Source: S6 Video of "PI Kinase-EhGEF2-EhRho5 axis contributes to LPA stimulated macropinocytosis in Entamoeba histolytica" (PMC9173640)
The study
The authors alter the amount or activity of EhRho5, a small GTPase of the Rho family, in cultured trophozoites (the motile, feeding form), and examine its part in macropinocytosis (bulk uptake of fluid) and in cell movement.

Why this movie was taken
It belongs to the random migration tests, in which cells move freely on a glass-bottom dish. Left panel: wild type (WT). Right panel: 4Trigger-EhRho5, in which EhRho5 is depleted by trigger-mediated RNAi silencing. Cells are loaded with CellTracker Orange, a fluorescent dye that makes the cells visible (shown in grey) and does not report EhRho5. Coloured outlines are cell boundaries found by Icy software; the coloured line is the path of the cell's centroid over the whole recording, with colour giving elapsed time (yellow-green early, red late). Live confocal imaging, 1.6 s between frames, 200 frames (counter 0 to 199), roughly 5 min. A scale bar is drawn in each panel; its length is not stated.

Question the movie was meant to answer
How do the movement and shape of EhRho5-depleted trophozoites compare with those of wild-type trophozoites?

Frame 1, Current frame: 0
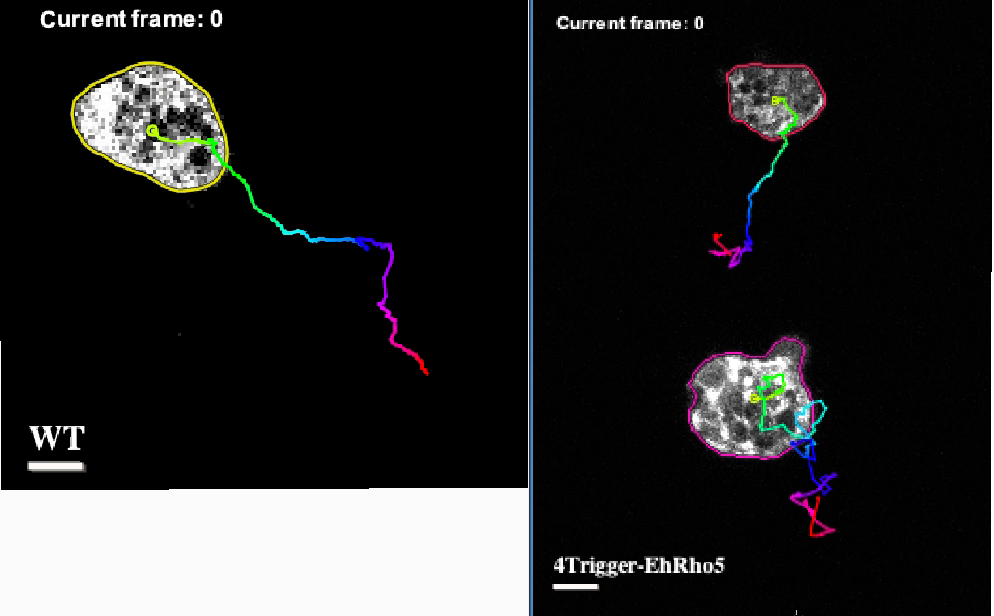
Entamoeba trophozoites crawl by amoeboid movement: a contractile actomyosin cortex pressurises the cytoplasm, and the cell advances where the cortex yields as a bleb or where actin assembly pushes the membrane out, while the rear retracts. Rho-family GTPases switch such cortical machinery on and off locally in other cells, and their actin rearrangements also drive macropinocytosis. This experiment asks whether losing EhRho5 changes how trophozoites form protrusions and hold a direction.

At the start, the wild-type trophozoite is already elongated and smooth-edged, tapering toward one end, which suggests a polarised cell. The two EhRho5-silenced cells are more compact; the lower one extends a blunt lobe with little of the bright granular content of the cell body, probably a bleb or young pseudopod of clear cytoplasm. Dark, dye-excluding compartments crowd all three cells; they are probably mostly vacuoles, but CellTracker cannot say which are macropinosomes.

The tracks, drawn ahead for the whole recording, show the wild-type cell will travel far with few reversals. One silenced cell will travel fairly straight, then dither; the other will repeatedly double back. Silencing may therefore impair persistence rather than abolish movement, though three cells and scale bars of unstated length limit the comparison.

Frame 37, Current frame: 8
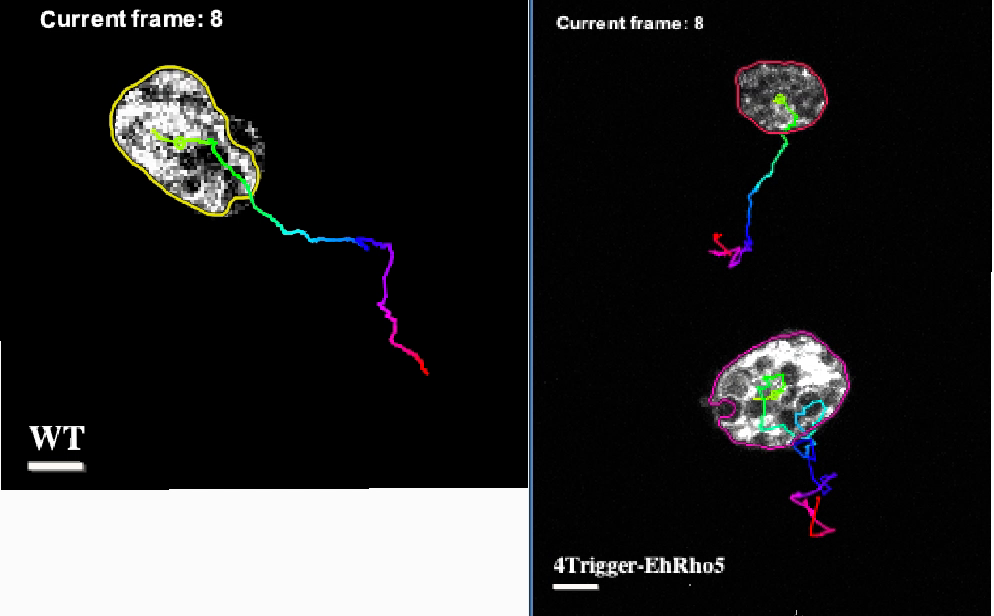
Both the wild-type cell and the lower EhRho5-silenced cell advance by filling clear protrusions with cytoplasm, so silencing has not removed this basic crawling cycle. For about 8 s the wild-type cell creeps forward with a smooth front. The front then throws out a dim, organelle-poor cap within about 3–5 s, while the granular body pushes in beside it and the rear follows. That speed and clear content suggest a pressure-driven bleb, though actin is not labelled. The software outline misses much of the dim cap, so the tracked centroid lags behind the true front.

In the lower silenced cell, bright cytoplasm fills the blunt lobe within about 5 s and the lobe widens into the body, supporting the earlier reading of a young protrusion. The cell moves that way, and its opposite end narrows into a small, retracting tail; the outline's loop there probably traces a dark vacuole. The upper silenced cell only rounds up, with no lasting protrusion and little displacement.

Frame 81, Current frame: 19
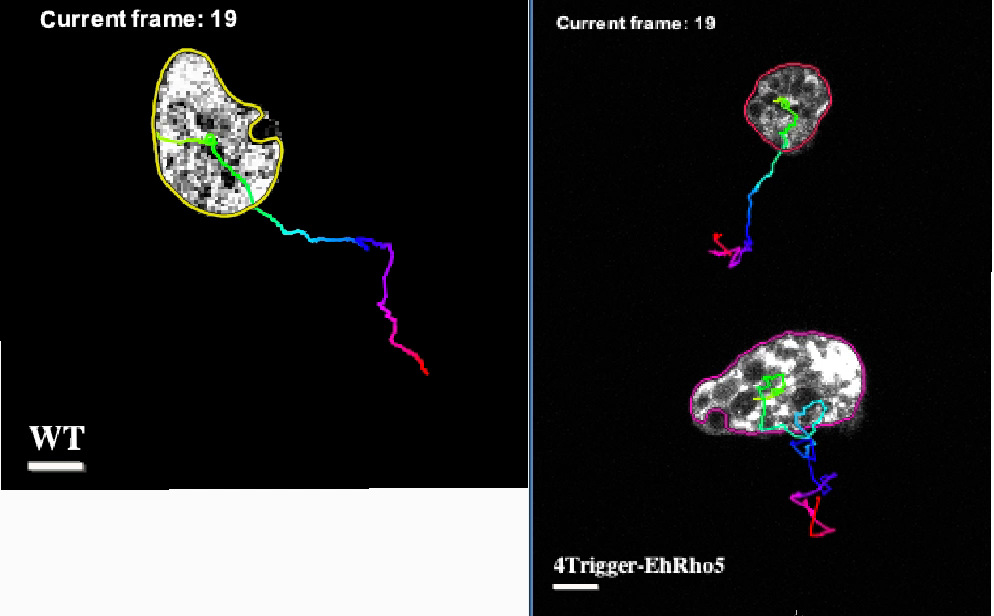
Over these roughly 18 s, all three cells push out new protrusions, and the difference lies in whether those protrusions agree on a direction. The wild-type cell's rear draws in early, carrying the body forward. The advance then slows as bright cytoplasm streams into a broad lobe to one side, a possible rival front. The dim cap does not fill as a bleb usually would: it persists as a dark pocket between two granular arms, so a vacuole at the edge or a macropinocytic cup is now also plausible.

The lower silenced cell first absorbs its tail and creeps on, then within about 3 s bulges a blunt, vacuole-containing lobe from that former rear. Its two ends now pull it long with little net progress, probably because the rear cortex failed to stay contracted. The upper silenced cell stays round until late, then tapers into a dim-tipped protrusion along its coming path, so EhRho5 depletion has not prevented it from polarising.

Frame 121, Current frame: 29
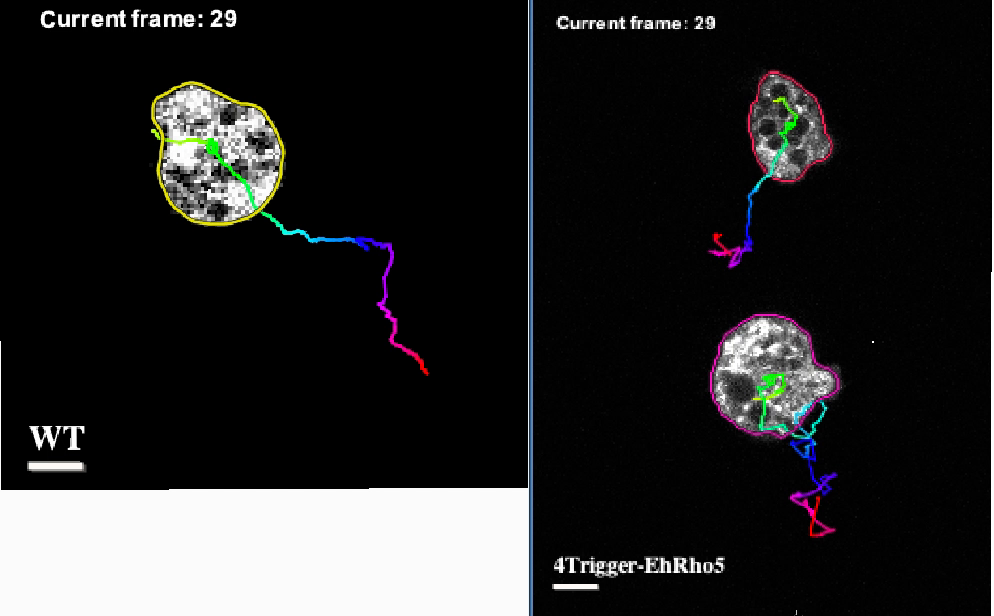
The lower EhRho5-silenced cell reverses polarity. Within about 3 s its cytoplasm pours into the lobe at the former rear, which swells into a round body, leaving a dumb-bell with a narrow waist. The old front then drains and shrinks to a knob over the next 13 s or so, behaving like a contracting tail. Cortical tension probably shifted to that end, driving the flow, though myosin is not labelled. This is a turnaround rather than a stalled crawl: the motor machinery works, but its direction is unstable.

The upper silenced cell loses its first taper, leans sideways, then extends a vacuole-poor lobe along its coming path and advances about half a scale bar. By the end, a second bulge appears on its flank.

The wild-type cell also pauses: its rival lobe shortens and it rounds with little displacement, so pausing is not specific to silencing. The dark pocket leaves its edge between clock frames 27 and 28, and a dark compartment then lies just inside the margin. A thin rim of dye had bordered the pocket all along, so it was probably an edge vacuole that the outline now encloses, rather than a cup closing.

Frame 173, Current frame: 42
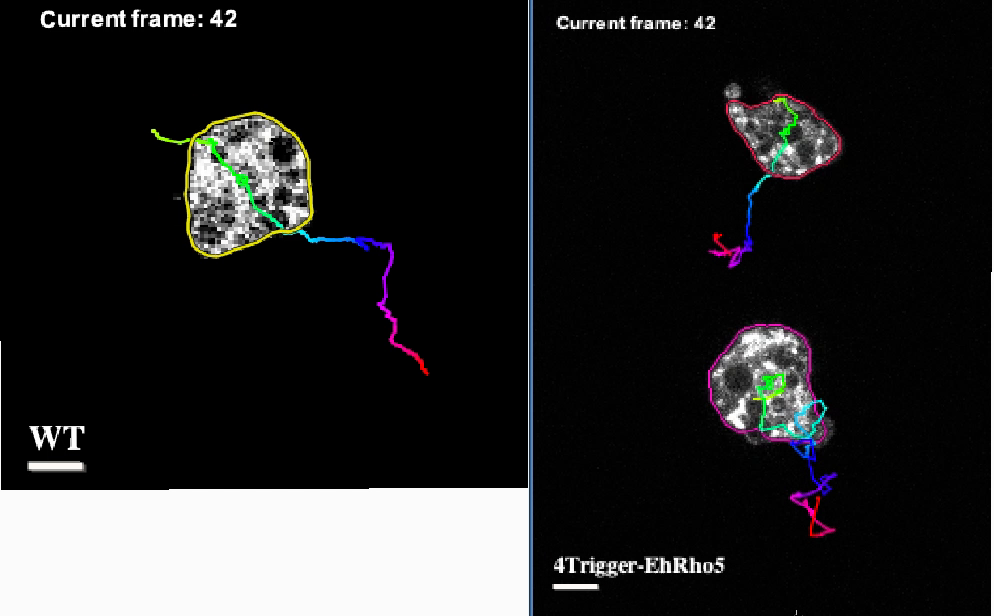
The wild-type trophozoite resumes directed crawling after its pause. Over about 21 s it draws in the knob at its rear and glides forward as one compact body. Its front broadens into two blunt corners, but these advance together, so the cell keeps its heading. Cortical contraction at the rear probably pushes cytoplasm forward.

The lower EhRho5-silenced cell absorbs the shrunken old front by about clock frame 38, then hardly translocates. By clock frame 42, dim, organelle-poor caps bulge from its lower edge, close to that absorbed site and partly outside the software outline; they are probably new blebs. The reversal therefore did not establish a lasting new front on the opposite side.

The upper silenced cell pushes out a flank knob within about 3 s, which becomes a taper ending in a small, dim bead. This could be a bleb on a narrow neck, or a tail tip still stuck to the glass; detachment cannot be judged in one optical plane. The body stretches across its coming path and makes little progress.

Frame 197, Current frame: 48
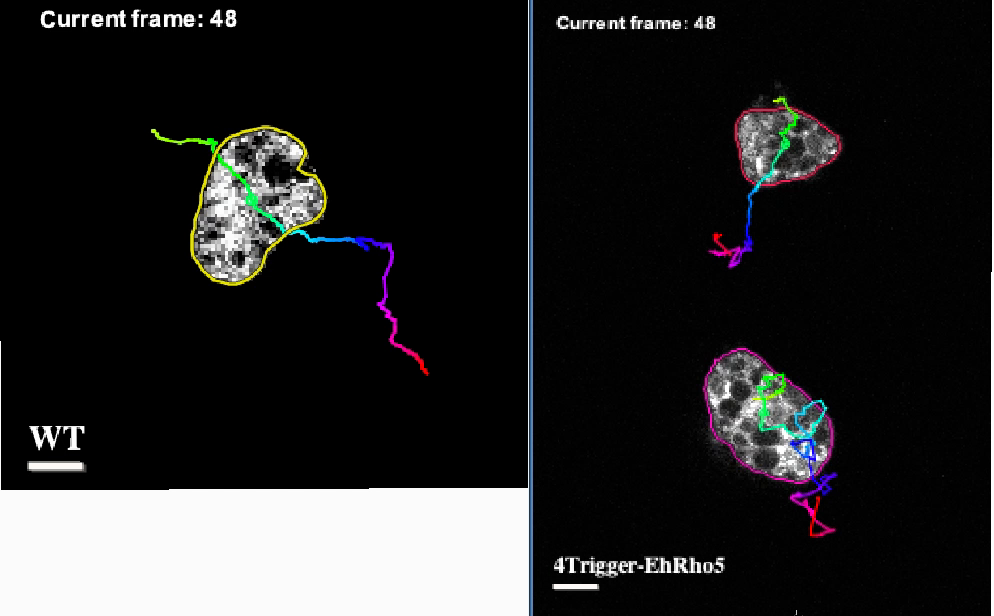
The lower EhRho5-silenced cell rebuilds a front beside the absorbed old one, which makes its earlier reversal short-lived. The dim caps at its edge fill within about 2–3 s, and a pale, organelle-poor zone spreads along that flank, supporting the bleb reading. By clock frame 45 the cell has stretched that way. Bright cytoplasm leads, then vacuoles move in and the opposite end shortens, probably squeezed by its cortex.

The upper silenced cell loses its flank knob by about clock frame 45, while its body broadens slightly along its coming path. This fits a retracting tail tip or bleb, although the bead could have left the optical plane.

The wild-type cell draws in its rear and slowly lengthens one front corner. Between clock frames 47 and 48 its outline changes abruptly: a rounded lobe projects beside a notch next to a large dark compartment. This could be a bleb or a macropinocytic cup. Competing protrusions thus also form in wild type.

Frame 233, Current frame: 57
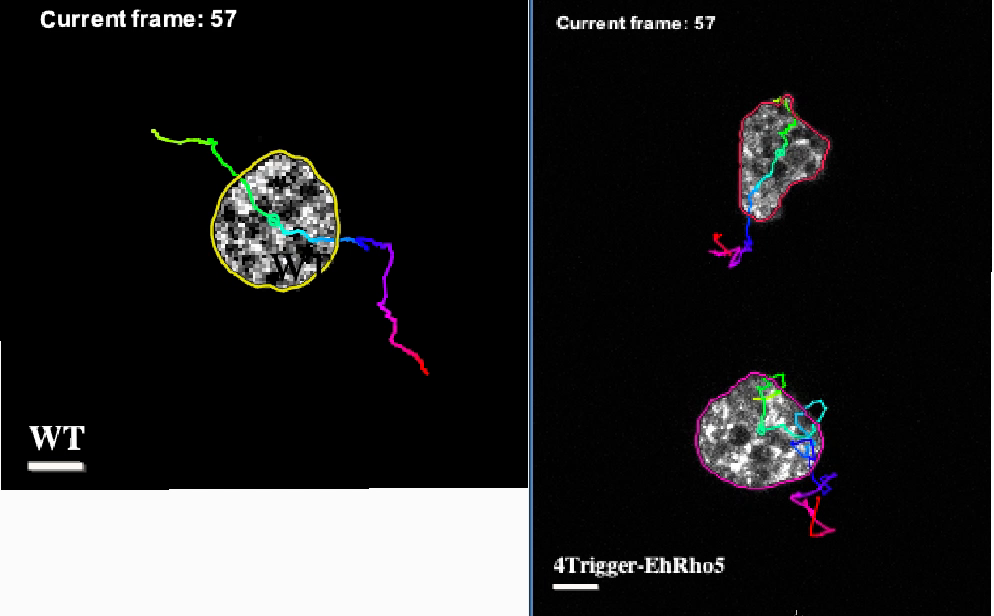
The wild-type trophozoite turns its side lobe into its advancing front. Over about 10 s the notch fills, the trailing side draws in and the cell rounds, moving forward along its path. The lobe was therefore not a lasting rival protrusion, as my last note implied. The large dark compartment stays inside as the notch closes, so this shows no cup-mediated uptake. The letter-shaped gap, and the outline's dent there at clock frames 49–51, come from a leftover label.

The upper EhRho5-silenced cell now commits to a front: from about clock frame 52 a granular lobe pushes out along its coming path within about 8 s. The dim material at its opposite end may be a trailing tail, so depletion still permits front–rear polarity.

The lower silenced cell draws in its rear end, but its cytoplasm spreads sideways into the flank and the former leading end recedes slightly. It rounds up instead of advancing, probably because no single cortical site stays weak.

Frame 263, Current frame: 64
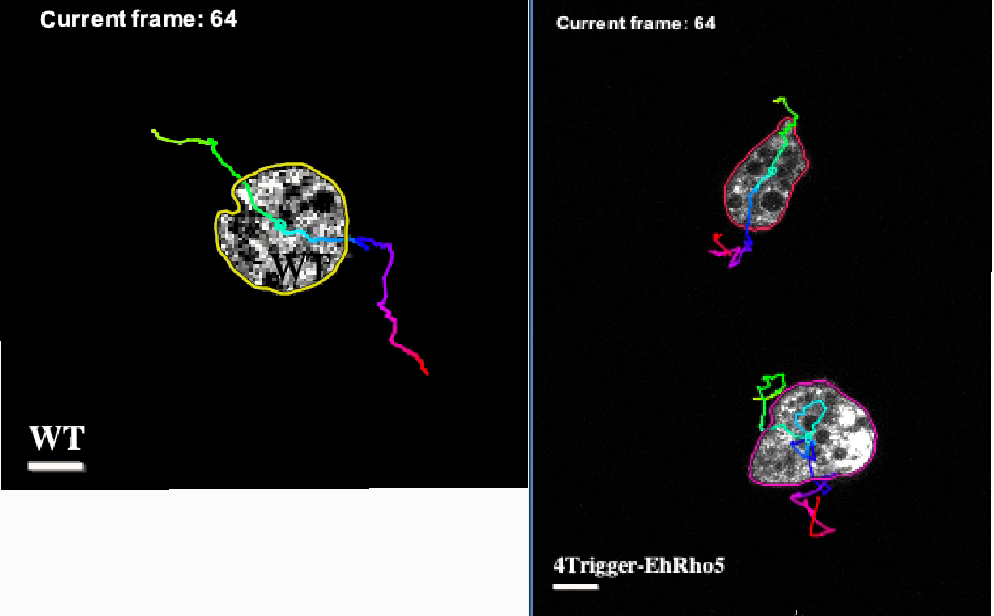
The lower EhRho5-silenced cell breaks its rounded state by repolarising toward the side facing its coming path. Between clock frames 59 and 61, cytoplasm and vacuoles pour into a broad new lobe while the opposite flank draws in to a blunt, vacuole-poor rear. By clock frame 64 very bright cytoplasm fills the leading edge. The centroid shifts by about one scale bar in roughly 11 s, so depletion does not prevent fast advance; this fits a local cortical release driven by contraction elsewhere, though neither actin nor myosin is labelled.

The upper silenced cell absorbs its flank bulge by about clock frame 61. Round vacuoles move into its broad front as the rear narrows to a small knob, strengthening the reading of stable front–rear polarity.

The wild-type cell makes the least net progress here. From about clock frame 61 its trailing side forms a deepening notch between two lips, either a macropinocytic cup or a crease from uneven retraction; it stays open, so no uptake is shown.

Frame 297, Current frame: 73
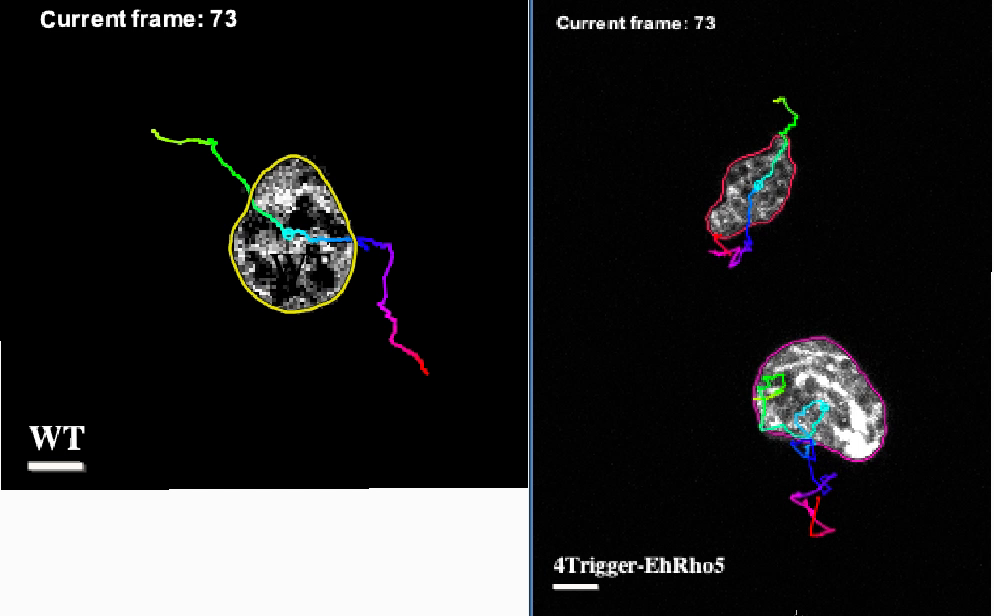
The lower EhRho5-silenced cell abandons its latest front, so that burst of advance was another short-lived polarity. By clock frame 69 the cell has extended a lobe at its upper flank, away from its later path, while its blunt rear shrinks to a knob that is absorbed by clock frame 73. Bright cytoplasm draws into curved streaks between the old bright front and the new lobe, suggesting flow along the convex flank. Faint caps beyond the outline are probably blebs. The cell ends kidney-shaped, its centroid having moved backward around a loop.

The upper silenced cell barely moves until clock frame 71, then pushes a granular knob from its front within about 3 s, off-axis but opposite its narrow tail. Its front–rear polarity thus persists, with bursts of protrusion.

The wild-type cell closes its notch by clock frame 67. This resolution cannot distinguish cup sealing from a smoothed crease. From about clock frame 70, a side lobe bulges across its coming path with little displacement: wild type also probes off-axis.

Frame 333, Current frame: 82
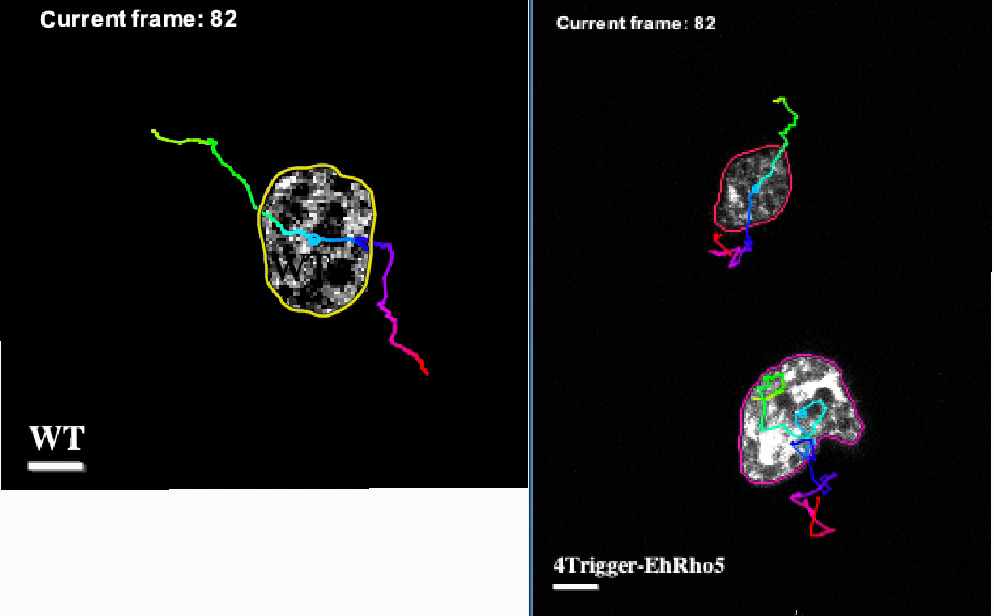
The lower EhRho5-silenced cell switches fronts again. A dim, organelle-poor cap appears at the end of the kidney opposite the old bright front at clock frame 74 and is filled by clock frame 76, a 3 s sequence that fits a bleb. The old front narrows to a stub as its bright cytoplasm disappears, and by clock frame 82 very bright cytoplasm packs the new lobe, probably driven across by contraction. The ends flank a concave edge, and the centroid swings about 0.7 scale bar toward the new lobe, so this transfer of cytoplasm displaces the cell as well as reshaping it.

The upper silenced cell absorbs both its front knob and narrow tail and rounds up almost in place. Its polarity is therefore less stable than I suggested.

The wild-type cell advances about 0.4 scale bar, drawing in its trailing side while still broad across its path. Its outline dips into dark compartments at clock frames 75–81, but cytoplasmic specks persist beyond the lower dip and the leftover label overlaps it; an edge vacuole is likelier than an open cup.

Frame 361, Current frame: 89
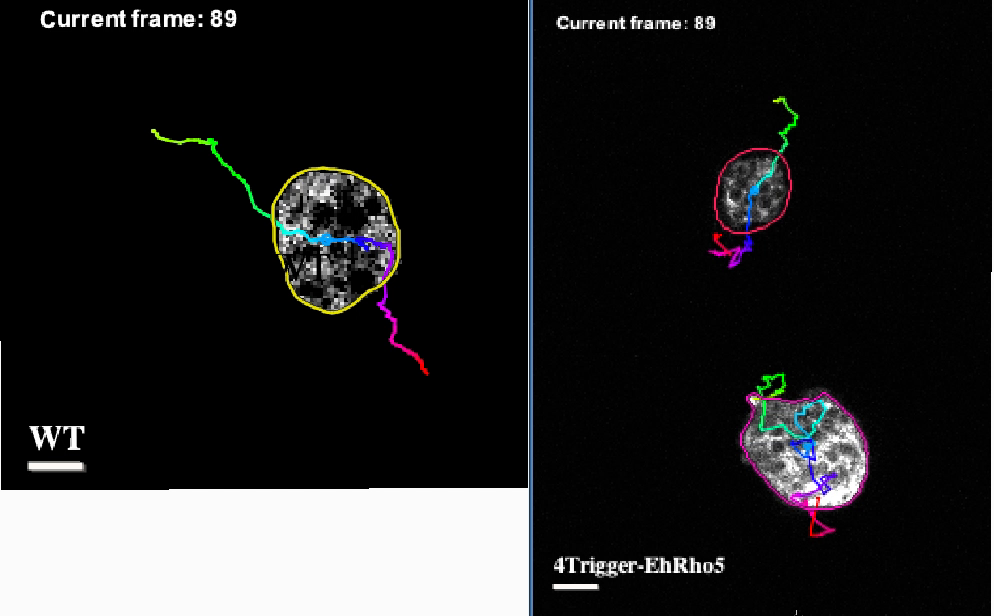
The lower EhRho5-silenced cell abandons the bright lobe I called its new front and repolarises once more, now along its coming path. By clock frame 84 cytoplasm fills the concave edge, with a faint cap beyond the outline near the old stub. One frame later, about 1.6 s, a blunt lobe has shot out nearly a scale bar there. So fast a step fits a bleb filled under pressure. A thin dim rim encloses the dark compartment at the lobe's tip, so an edge vacuole is likelier than an open cup. By clock frame 87 the lobe has swollen and the former body drains into it. By clock frame 89 the cell has rounded, with bright cytoplasm at its leading edge and a concave rear ending in small points, probably retracting or still-attached membrane.

The upper silenced cell rounds further and barely moves. The wild-type cell bulges along its path as its trailing side draws in, a smaller advance but one that keeps its heading.

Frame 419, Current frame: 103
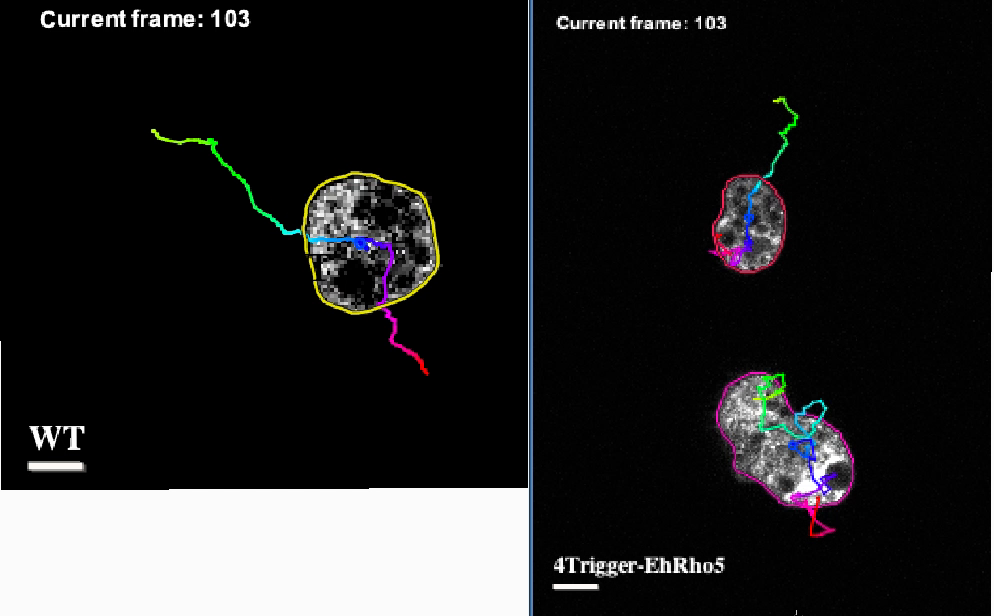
The lower EhRho5-silenced cell loses its front again and throws its cytoplasm backward. Its concave rear fills by about clock frame 93, then for more than 10 s the cell mainly reshapes, building a side corner while a bright cytoplasmic crescent stays packed along the opposite edge. At clock frame 102 a blurred haze appears beyond the far side, away from its coming path. One frame later, about 1.6 s, a vacuole-poor granular lobe fills that site, reaching out about one scale bar and leaving a waist. Pressure-driven flow through a weakened cortex would act this fast, but the haze suggests that the lobe formed partly outside the optical plane, which exaggerates its speed. The crescent did not advance, so bright cytoplasm, which I had used to mark a front, is not a reliable sign of one.

The upper silenced cell ends its pause: vacuoles and cytoplasm shift forward from about clock frame 94, and it advances more than half a scale bar. Its rounding was therefore a pause without a lost heading.

The wild-type cell advances similarly, extending a blunt front corner by clock frame 94 as its rear follows, then slows and rounds. Wild type is thus not faster here; the clearest contrast is the lower cell's reversal.

